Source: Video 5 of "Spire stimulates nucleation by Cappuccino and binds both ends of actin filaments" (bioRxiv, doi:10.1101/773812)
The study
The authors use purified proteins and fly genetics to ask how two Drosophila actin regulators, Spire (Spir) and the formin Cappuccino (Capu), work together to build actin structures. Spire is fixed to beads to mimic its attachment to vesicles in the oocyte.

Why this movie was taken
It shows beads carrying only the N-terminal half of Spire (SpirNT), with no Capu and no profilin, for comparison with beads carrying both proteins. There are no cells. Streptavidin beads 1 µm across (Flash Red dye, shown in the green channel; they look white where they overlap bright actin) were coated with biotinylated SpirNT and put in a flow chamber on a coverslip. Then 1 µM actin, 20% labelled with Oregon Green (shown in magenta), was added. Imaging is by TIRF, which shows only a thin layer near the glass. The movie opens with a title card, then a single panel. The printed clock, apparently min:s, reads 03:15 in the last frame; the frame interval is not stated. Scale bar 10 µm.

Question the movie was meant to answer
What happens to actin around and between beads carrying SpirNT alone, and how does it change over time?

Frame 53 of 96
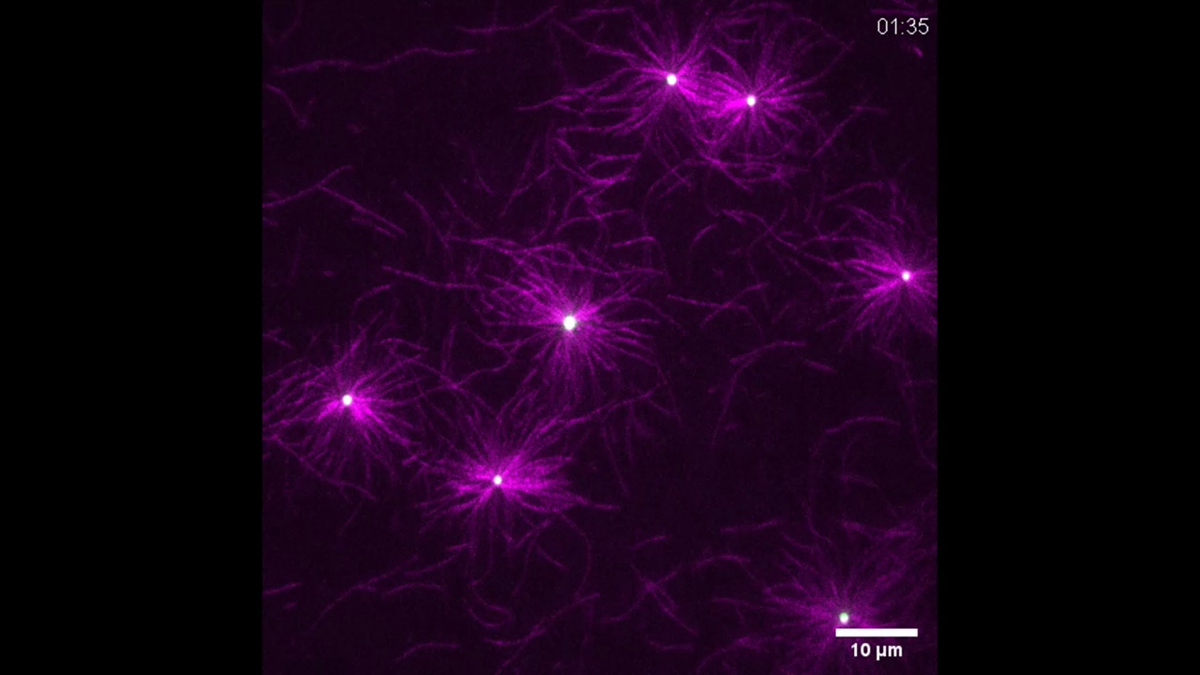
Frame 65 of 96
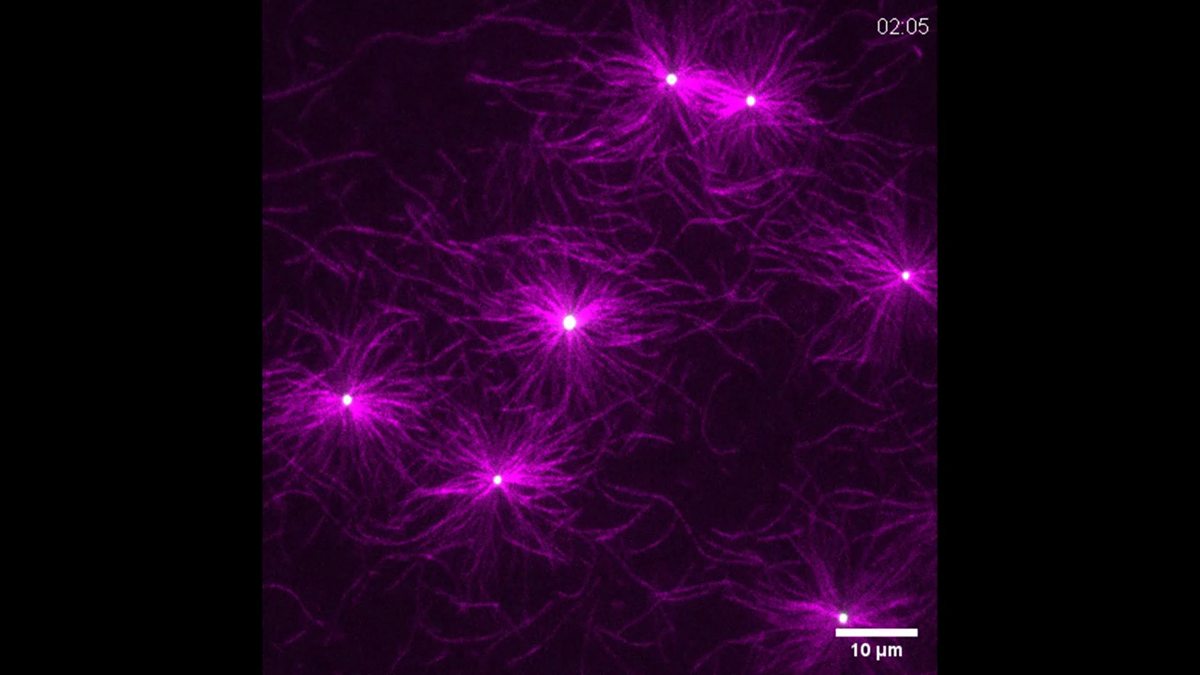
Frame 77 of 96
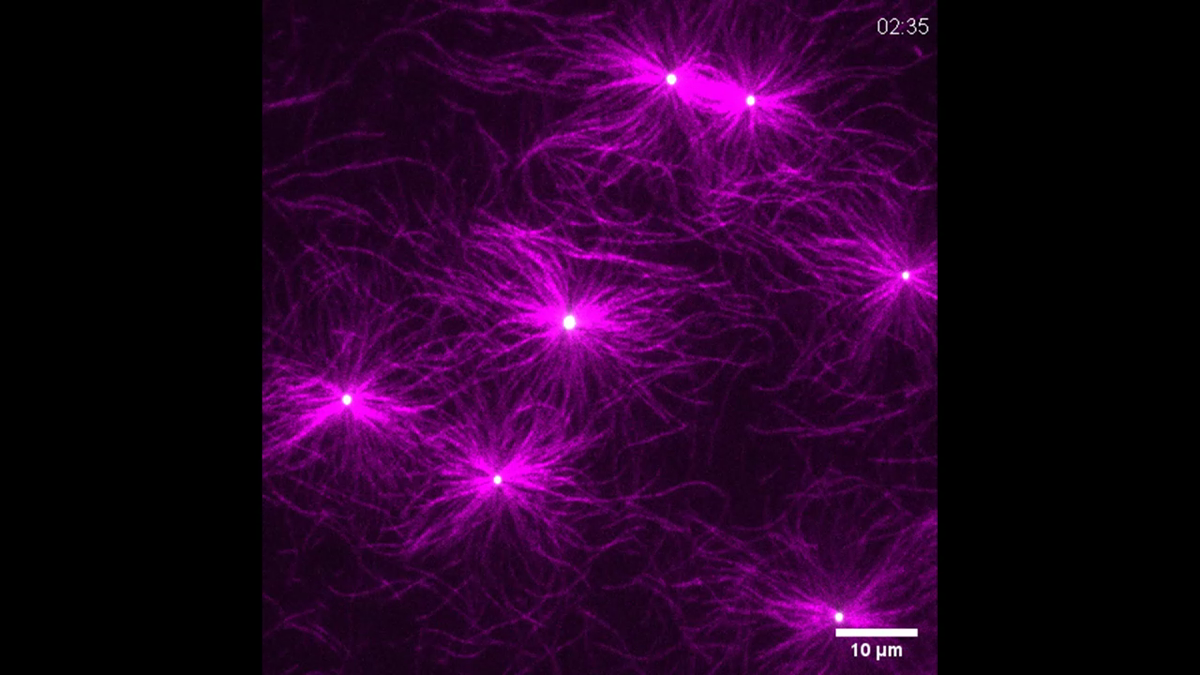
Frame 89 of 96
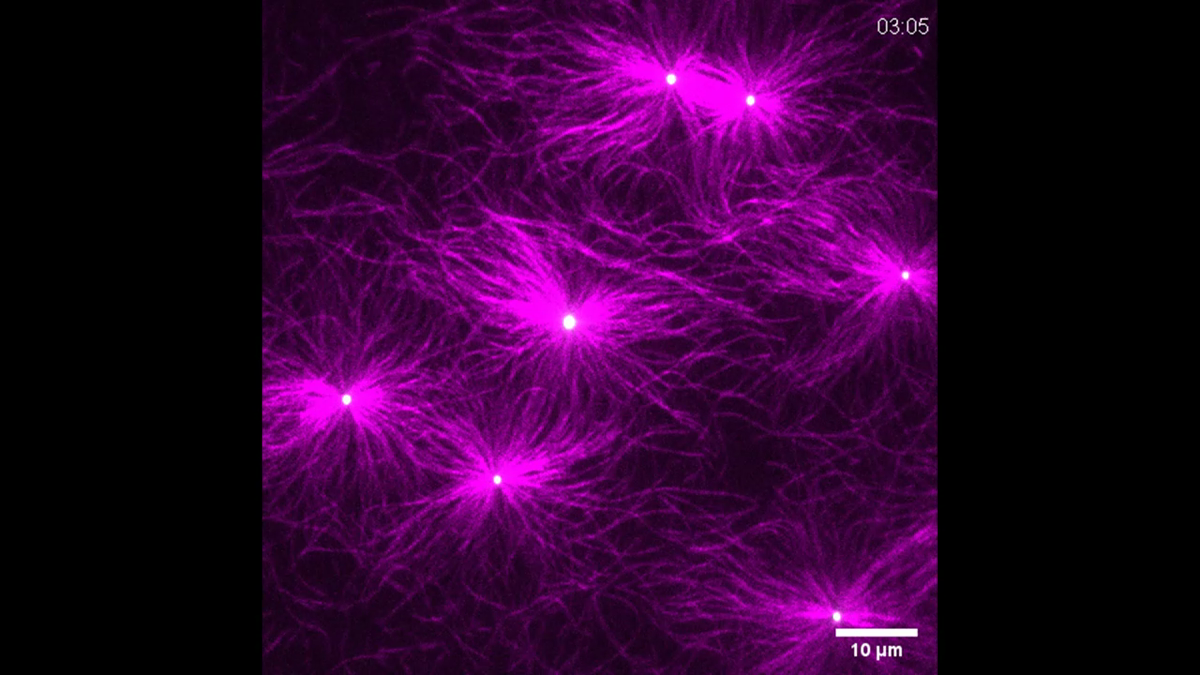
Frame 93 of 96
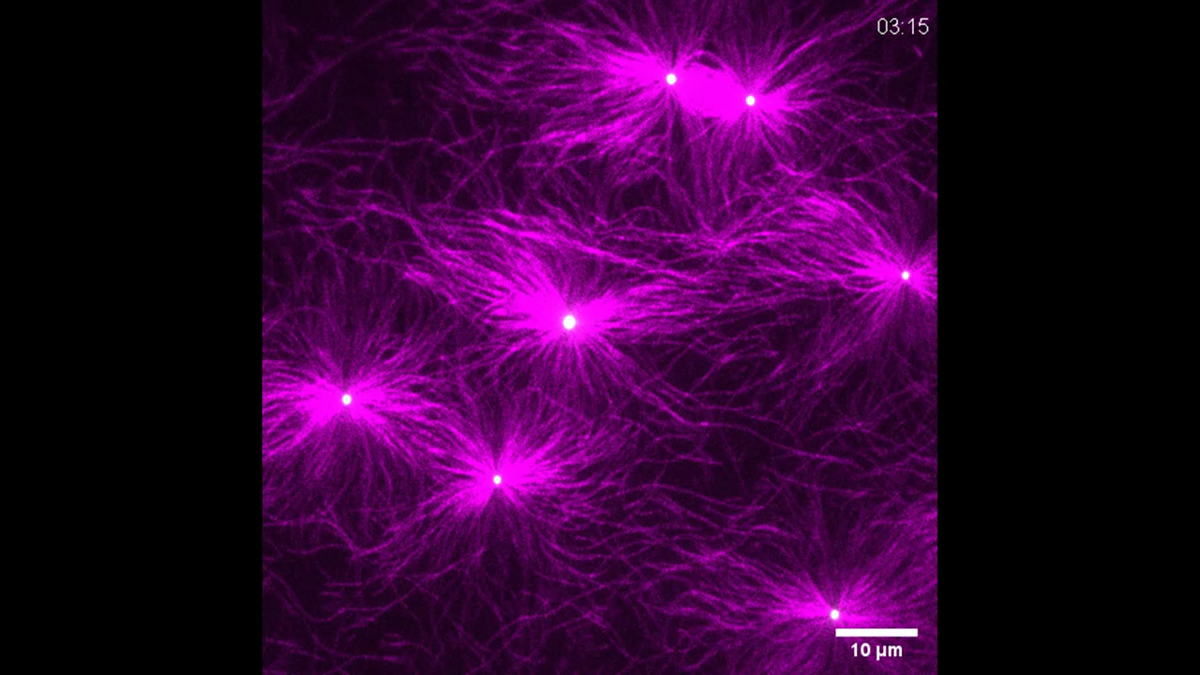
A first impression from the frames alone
Filaments between two SpirNT beads bow outward while the bead spacing stays fixed. Seen: from about 02:15 the outer filaments of the bridge arch away from the line joining the beads, with gaps beneath them, and the arch is farthest out at 03:15. The spacing stays near 10 µm. Inference: filaments held or blocked at both beads and still lengthening would have to buckle. This would be direct evidence of insertional growth at, or growth against, a SpirNT surface, which bears on the unknown anchored end. The arcs are redrawn between moments, so bent arms overlapping from the two beads fit as well.

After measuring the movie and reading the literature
Curved actin bridge between beads; buckling not shown
In the one close pair of Spire-coated beads filmed, curved actin strands lie between beads that stay a fixed distance apart, but the most visible arch does not bow further outward and single strands cannot be followed, so the movie gives no evidence that growing filaments buckle there.

Two Spire-coated beads 10 µm apart become joined by a dense actin bridge. The first reader saw its outer filaments bow outward and asked whether growing filaments were buckling. The decisive test, following one filament from bead to bead, cannot be run here: arcs are not trackable, and this is one bead pair in one movie with no second SpirNT-only pair.

What is seen. Bead spacing is constant in 26 of 26 distinct images. Curved strands with dark gaps beneath are real and appear in the authors' own pseudocolour panel of this pair. They lie mainly on the side away from the central bead, not facing it. Curvature does not begin at 02:15: ridges 2.0-2.6 µm off axis exist by 100-115 s. The dominant upper arch stays put from 155 to 195 s, slope -0.12 ± 0.22 µm/min, where unrestrained growth of a pinned filament should give about 1.2 (my calculation). The outermost ridges show no trend either. The brightness contour widens, but so it does on 7 of 8 flanks of two isolated beads, so widening mainly reflects more actin and a clipped display.

How far this goes. I injected synthetic arches moving at 1.2 µm/min. The measurement recovers bright ones (8 of 8 isolated flanks) but misses faint ones, and on the real upper flank it sees only the brightest. The lower flank, 0.72 ± 0.63, is inconclusive; the upper slope over the longer 135-195 s window is weakly positive, 0.37 ± 0.25; and an arc near 4 µm does stand out in the last frame. So steady outward movement is excluded for the dominant upper arch only.

Explanation, inferred. Slack, curved filaments from both beads, some captured by the opposite bead, suffice. Flank strands form more continuous bead-to-bead paths than a synthetic overlap of isolated asters, though that null is rough. The paper reports the connections in this movie and shows, under sparser conditions, that Spire beads hold pointed ends while neighbours capture and cap barbed ends; a captured end slows from about 7 to 1 subunit/s. In Video 9, the only opened movie with a filament bridging two beads, it curves and then straightens. Marks on SpirNT-held filaments do not move, whereas on mDia1 beads they do, which contradicts insertion at the anchored end where it could be seen.

Overall: a real curved bridge, already pictured in the paper, with the arc shape unremarked there. Growth-driven buckling is not shown and is not fully excluded (about 7-10%).

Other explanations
1. Insertional growth at a SpirNT surface with buckling (about 3%). For: fixed beads, arcs. Against: marks do not move on SpirNT-held filaments (Fig. 3C, S1G) while they do on mDia1 beads (Fig. 2C); those were sparser conditions. A spanning filament growing at about 0.03 µm/s (rate used in PMC4446331) should raise a 2.4 µm arch by roughly 0.8 µm in 40 s (my calculation); the dominant arch moved by about 0.
2. Free barbed ends growing against, or slowly while held by, the opposite bead, pushing the filament into a bow (about 7%). Not excluded for faint arcs, for the lower flank or inside the clipped core.
3. Bent arms that overlap with no filament spanning both beads (about 15% as the whole explanation; likely for some arcs). For: isolated beads have curved arms. Against: bead-to-bead continuity, and the paper's capture data.
4. Artefact: the arches are real (also in the authors' pseudocolour figure); the widening of the solid magenta area is largely clipping plus more actin. Bead drift is excluded.

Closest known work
Nearest: source preprint 10.1101/773812 (opened): same bead pair; reports bridging, pointed-end retention, barbed-end capture and capping. Left over as new: only the unremarked arc shape, with no supported mechanism.
PMC3934834 (passages read): Nt-Spire caps barbed ends (Kd 3.8 nM) and arrests single-filament growth; soluble protein, no bead pairs.
PMC3082516 (passages read): filaments growing between gelsolin-coated magnetic beads push them apart; buckling ruled out because filaments were under 0.5 µm; beads free to move.
PMC4446331 (passages read): filaments from neighbouring nucleation patterns pass into antiparallel bundles or bend on meeting; different nucleator and geometry.
Kovar & Pollard 2004 (formin insertional growth and force): seen only as a reference in PMC3082516, not opened.

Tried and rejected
Minimal-path tracing of the arch apex: the aster-overlap null gave the same or larger outward slope. RMS bridge width and structure-tensor angles: weakly discriminating. Brightness-contour width: confounded by increasing actin and clipping. Mean ridge position as evidence: dropped, because the search window gives similar means around isolated beads. Ridge-slope test: kept, but injection shows it is valid only for bright arches.

